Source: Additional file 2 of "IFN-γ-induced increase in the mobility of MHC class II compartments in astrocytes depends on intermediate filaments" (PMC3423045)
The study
The authors culture primary astrocytes from the cerebrum of 1-day-old mice, either wild-type or lacking the intermediate filament proteins GFAP and vimentin. They treat some with the cytokine interferon-γ (IFN-γ, 600 U/ml, 48 h), and track vesicles in living cells before and after adding 1 mM ATP.

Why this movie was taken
It is the wild-type, IFN-γ-treated condition, apparently before ATP (the ATP movies are separate files). Cells took up Alexa Fluor 546-dextran for 16 h and were washed for 3 h, to label late endosomes/lysosomes; these are the white spots. Single-panel confocal time-lapse, one image every 2 s, tracked for 30 s. No clock or scale bar is printed. Coloured circles and lines appear to be the tracking software's marks on selected vesicles and their paths; many spots are not marked. The lines may show whole paths in every frame. The meaning of the individual colours and of the red corner square is not stated.

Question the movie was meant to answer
How do dextran-labelled vesicles move in IFN-γ-treated wild-type astrocytes, how far, and along what kind of paths?

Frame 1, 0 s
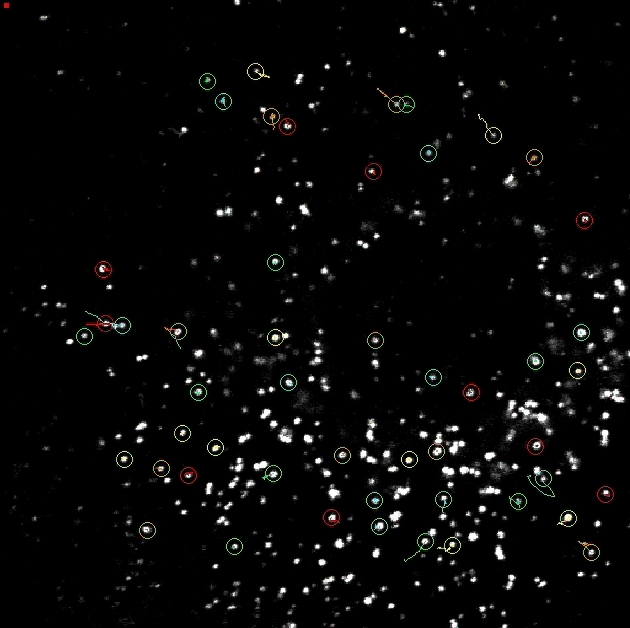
These are cultured mouse astrocytes, seen only through their late endosomes and lysosomes. The cells took up fluorescent dextran from the medium by endocytosis, and the 3 h wash gave it time to move on into these degradative compartments. In animal cells generally, kinesin and dynein haul such vesicles along microtubules in opposite directions, with pauses, while tethering, actin and crowding confine them. These wild-type cells also have GFAP and vimentin filaments, which could guide or obstruct traffic. IFN-γ is known to induce MHC class II in astrocytes, and those molecules pass through late endosomes/lysosomes on their way to the surface, so vesicle mobility may bear on antigen presentation. This file apparently gives the baseline before ATP, which typically raises astrocyte calcium.

The cells are well loaded: hundreds of separate puncta are crowded and partly clustered in one region and sparser elsewhere, perhaps marking perinuclear and peripheral cytoplasm, though no nucleus or cell border is labelled. A single frame shows no motion, but if the overlaid lines are complete 30 s paths, the population is mixed. Most marked vesicles barely leave their spot, suggesting confinement, while a few have longer, fairly straight paths, as expected for motor transport, and one path bends back sharply, possibly a reversal or track switch.

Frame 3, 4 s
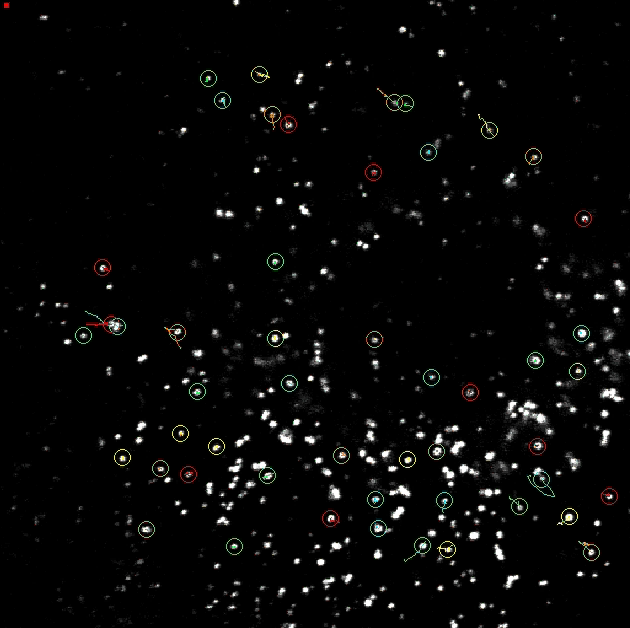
The labelled lysosomes and late endosomes show two behaviours in 4 s: most jitter in place, while a minority make directed steps. The movers advance along lines already drawn at 0 s, which supports reading these as whole paths and most of the marked population as confined.

The movers act independently. One vesicle in the crowded region jumps in the first 2 s and then nearly stops, a neighbour near the lower edge of that region barely moves and then steps, and another shifts steadily. Such unsynchronised stop-and-go suggests motors engaging and releasing on individual vesicles rather than flow or whole-cell drift.

In the sparse cytoplasm, two marked vesicles travel toward each other along closely aligned paths, and a third, unmarked vesicle sits between them, so by 4 s three signals nearly merge. This would fit kinesin and dynein working on the same or parallel microtubules, though neither is labelled. Whether the pair will pass, dock or fuse, with each other or with the third, cannot be told yet. Even the fastest cover only about one spot width.

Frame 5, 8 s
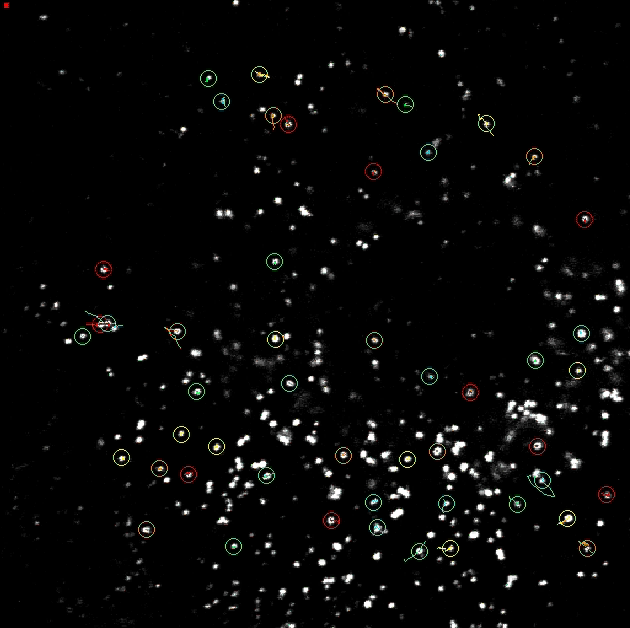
Motors are now carrying a few lysosomes and late endosomes farther, while most stay confined. The clearest new run is in the sparse upper cytoplasm: a vesicle beside a nearly stationary neighbour creeps for 2 s, then pulls away faster, covering nearly two spot widths in all. Because the neighbour stays put, this is active transport of one vesicle, not flow. Two vesicles in the crowded lower region also pause until 6 s and then step, repeating the unsynchronised stop-and-go.

The pair that had been converging now moves the same way, so they did not settle together, and the unmarked vesicle at their meeting point stays behind. One of the pair apparently reversed while the other carried on, probably through a switch in motor dominance, though shared pulling or a tethered contact could also explain it. Because all three signals overlapped, the tracker may have swapped identities, and fusion is not shown. The one left behind argues against the local cytoplasm moving as a whole.

The vesicle with the sharply bent path only dithers, so that path's shape reflects intermittent rather than continuous travel.

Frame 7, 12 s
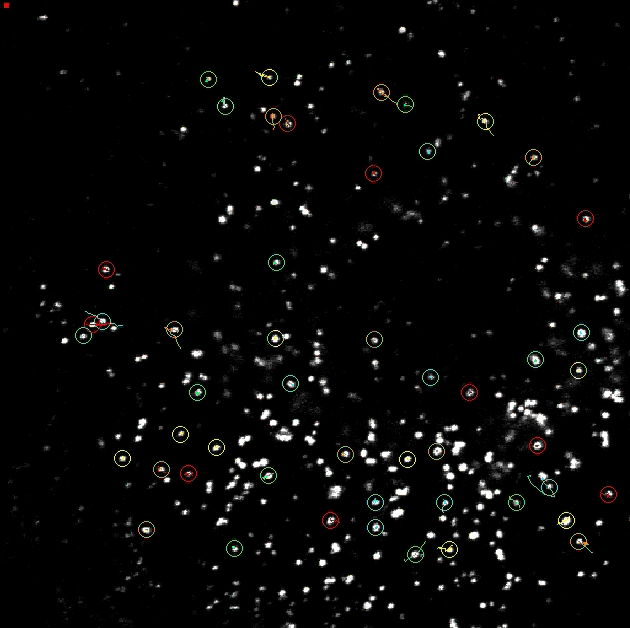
Motors are handing movement from one set of lysosomes and late endosomes to another while most stay confined. The vesicle with the sharply bent path stops dithering: it creeps until 10 s, then speeds up toward the bend, about one and a half spot widths in all. A bright unmarked neighbour sets off in the same 10–12 s step and covers about the same distance, so the two may share a cause: a common track, a physical link, or a local shift of the track itself. A separate motor engaging on each, or release from a tether, would not by itself explain the matched start.

Timing still differs between other vesicles. One at the lower margin jumps and then almost stops, one in the upper cytoplasm waits before stepping, and another nearby moves throughout. The upper vesicle that had run past its stationary neighbour slows to a crawl, so its burst lasted only seconds.

The formerly converging pair keeps moving the same way, but the leader draws ahead. Two separable signals argue against completed fusion or a rigid link, and favour independent transport or a brief contact. If the tracker kept their identities, one of them did reverse. An unmarked pair also reorients, so mobility is not limited to tracked vesicles.

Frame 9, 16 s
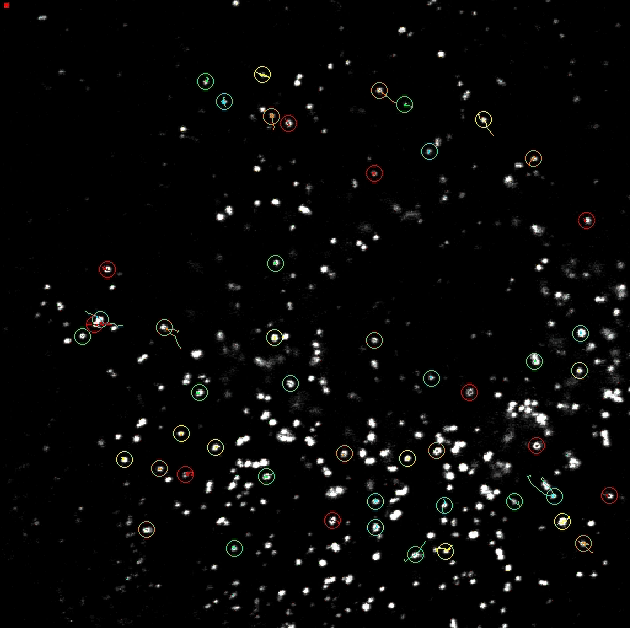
Motors or a moving track deliver the sharply bent-path vesicle to its bend, with most of the advance by 14 s before it slows. The unmarked neighbour that set off with it keeps pace behind, in the same direction and with the same fast-then-slow pattern, while other nearby vesicles stay put or drift differently. That argues against bulk flow. The two lysosomes or late endosomes probably share a microtubule, though a physical link or movement of the track itself could also explain such closely matched steps.

Elsewhere, a vesicle at the edge of the crowded region travels more than a spot width to the end of its drawn path, and an upper one moves fairly steadily. A lower-margin vesicle turns back toward a heavily retraced part of its path, so it is moving to and fro rather than making net progress.

The pair that had separated closes again by small opposing movements. This favours repeated encounters over completed fusion, although overlap still limits identification. Most other marked vesicles remain confined.

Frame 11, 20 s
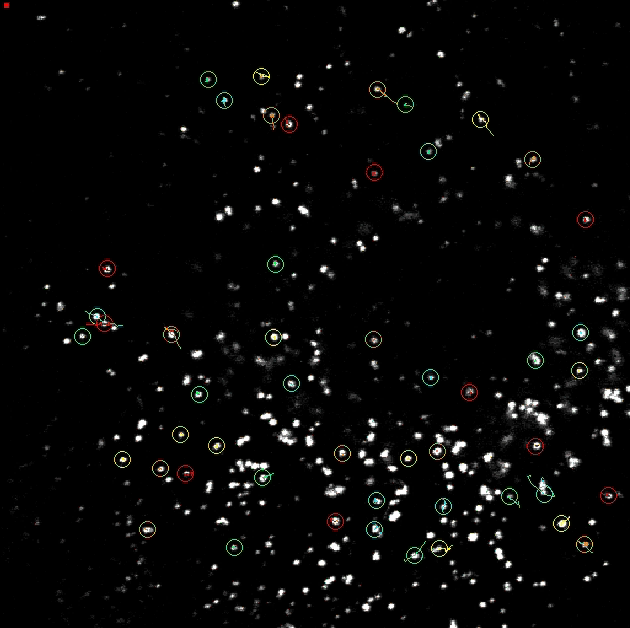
The sharply bent-path lysosome or late endosome pauses at its bend until 18 s, then leaves it, going back along a slightly offset course. The unmarked vesicle that had followed it pauses too, and also starts back after 18 s, by about half a spot width or a little more. Matched pauses and reversals are hard to explain by opposing motors trading dominance on one vesicle alone; a shared track that shifts, or a contact between the two, is now more likely, although a track switch by the leader remains possible. The two signals nearly overlap, so neither fusion nor docking is shown. Another vesicle, at the edge of the crowded region, reverses from the end of its drawn path, moving back about one spot width by 18 s and then slowing.

The recurrently meeting pair separates again: after 18 s one moves quickly past the other, which drifts slightly the opposite way. If the tracker kept identities, they passed rather than fused.

At the lower margin, the to-and-fro vesicle now barely moves, while a different one makes most of its sideways step after 18 s and one near the bent path moves mainly before then. Bursts elsewhere thus remain unsynchronised, and most marked vesicles stay confined, so much of this transport gives little net displacement.

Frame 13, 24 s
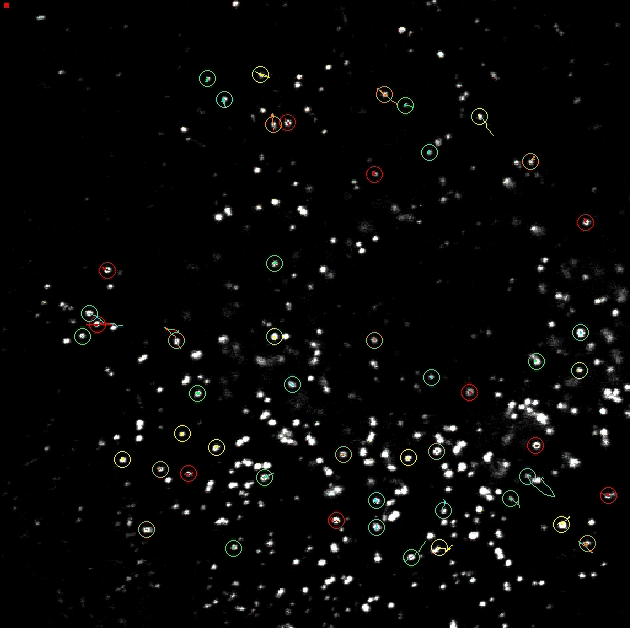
Motors now give the bent-path lysosome or late endosome its longest run in this file. Already off the bend, it travels about four spot widths to the end of its drawn line, roughly two thirds of that by 22 s. It returns beside its outbound path and finishes beyond the unmarked vesicle, which itself goes back more than one spot width in the same general direction. The brighter, unmarked signal and the fainter, marked one separate again, so the overlap was probably a passing encounter rather than fusion, although identities could have been swapped while they overlapped. The neighbour's shared but shorter return suggests that a bent, shifting track or a brief contact moves both, while the bent-path vesicle is also carried farther by its own motors, perhaps on a neighbouring microtubule.

In the upper cytoplasm, the vesicle that earlier ran past its stationary neighbour waits until 22 s, then backs up along the same path by about one spot width, consistent with bidirectional transport on one track. The recurrently meeting pair first spreads slightly; after 22 s both move the same way, which requires one to reverse again. Most marked vesicles still barely move.

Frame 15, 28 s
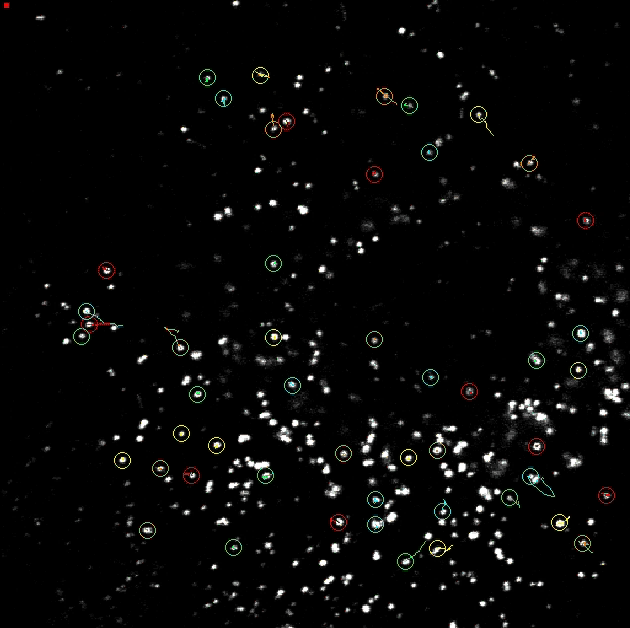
Motors or tethers now hold the bent-path lysosome or late endosome almost still: its long run is over, and it slips back only about half a spot width by 26 s, toward the unmarked vesicle, then stays. Its drawn line shows an outbound leg and a longer return, so much travel yields a net shift of only about two spot widths.

Transport continues elsewhere. One of the recurrently meeting pair advances another spot width, almost to the far end of its line and mostly by 26 s, while its partner shifts slightly the same way only afterwards and a third vesicle beside them barely moves. A vesicle between the crowded region and the pair steps about a spot width, nearly all by 26 s, whereas one at the crowded region's lower edge covers a similar distance more evenly. In the upper cytoplasm, one vesicle creeps steadily while another, the formerly stationary neighbour of the early runner, waits until 26 s to step. These staggered, differently directed moves again favour individual motor engagement over cytoplasmic flow. Most marked vesicles remain confined; whether GFAP or vimentin contributes cannot be judged without the knockout comparison.

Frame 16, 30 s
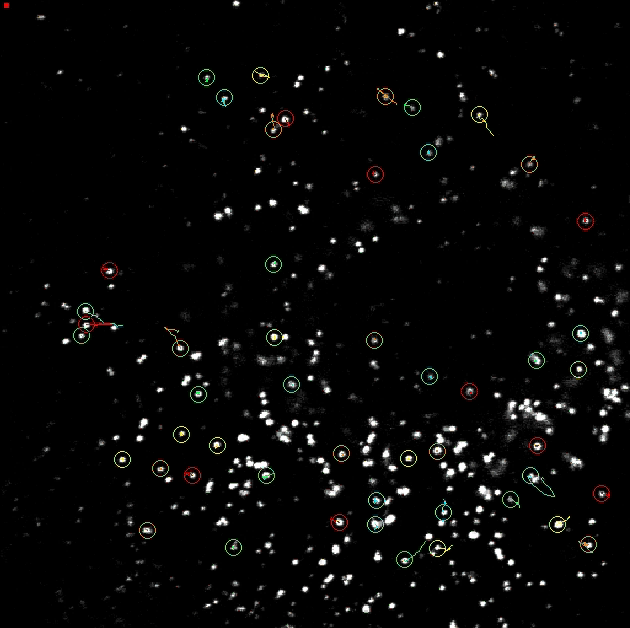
Motors appear to start two short runs among otherwise quiet late endosomes and lysosomes. Near the lower margin of the crowded region, two vesicles each step a little under one spot width in roughly opposite directions, which again argues against flow or cell drift. One reaches the end of its short path, while the other moves back across a path it has already retraced, gaining little net distance. In the sparse cytoplasm, the member of the recurrently meeting pair that has reversed repeatedly creeps on by about half a spot width to the end of its line while its partner, which has gained the most net distance, nearly stops; a vesicle nearby makes a similar small shift the other way. The upper vesicle that began to step after 26 s moves on a little. The bent-path vesicle stays parked, probably tethered or between motor engagements.

Over 30 s, then, most marked vesicles remain confined, and a minority make brief, directed, often reversing runs of one to a few spot widths. Sampling every 2 s could miss faster reversals, and this file alone cannot separate effects of IFN-γ, intermediate filaments or ATP.

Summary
Astrocytes store endocytosed dextran in late endosomes and lysosomes. Microtubule motors probably haul these vesicles in short bursts, while tethers, crowding or opposed motors hold most of them in place; neither motors nor tracks are labelled here. Throughout the 30 s, most marked vesicles only jitter. A minority mostly start and stop independently, which rules out simple flow or cell drift as the main cause. In the sparse cytoplasm, two vesicles converge by 4 s on a third, unmarked one that stays put, travel the same way by 8 s, and repeatedly meet and separate until 24 s, without proven fusion. If identities held, one moves nearly always in one direction and ends about six spot widths away, the largest net shift among the marked vesicles; the other reverses three times, travelling about ten spot widths for a net three. An upper vesicle advances quickly by 8 s, slows, and backs up after 22 s. The bent-path vesicle waits, runs to its bend by 16 s, leaves it after 18 s, and makes a longer return run by 24 s before parking. Travel therefore often exceeds net displacement, and the population shows no overall change in behaviour.

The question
The movie answers this partly. In these IFN-γ-treated wild-type astrocytes, about two thirds of the 50 marked vesicles end within about one spot width of their start. Roughly one in five ends clearly farther away, usually by two to four spot widths and at most about six. Movers follow nearly straight, bent or retraced paths with pauses and reversals. Comparing 0 and 30 s shows net displacement; 8, 16 and 24 s show the bursts and reversals. Vesicles end where lines already drawn at 0 s end, confirming whole-path overlays. Without a scale bar, distances in micrometres are unavailable. Marked vesicles probably over-represent movers: about one in three ends more than a spot width away, against about one in seven of some 320 unmarked ones, although crowding makes long unmarked runs harder to follow. Measured the same way, only about one in ten marked vesicles moves that far in the companion files of untreated wild-type cells, IFN-γ-treated filament-deficient cells, and IFN-γ-treated wild-type cells after ATP. The last shows this same field, so the drop there is in the same vesicle population. This fits IFN-γ raising mobility in a filament-dependent way and ATP lowering it, but it is one field per condition and not a test.

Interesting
1. Two vesicles, the bent-path one and one at the edge of the crowded region, reverse onto offset paths and overshoot their starting points (16–30 s). They may change microtubule as well as motor direction. I am confident of the geometry, less so of the cause, since a track could shift. Labelled microtubules imaged faster would test this.

2. An unmarked vesicle sets off with the bent-path vesicle and matches its steps from 10 to 16 s, pauses with it, and starts back with it after 18 s, returning nearly two spot widths while the bent-path vesicle goes about five. A shared, bending track or a brief contact would move both, with motors carrying one farther. Confidence in the matched timing is moderate, because the signals overlap on the way back; it is one event. Two-colour dextran loading and microtubule labelling could resolve identity and contact.

3. Several of the largest net shifts in sparse cytoplasm point away from the crowded region, including both members of the meeting pair. If that region is perinuclear, this could be a kinesin-driven outward bias. Confidence is low, with few vesicles, no cell borders and at least one clear mover heading the other way. Nuclear, membrane and microtubule plus-end markers, followed by acute motor inhibition, would test it.

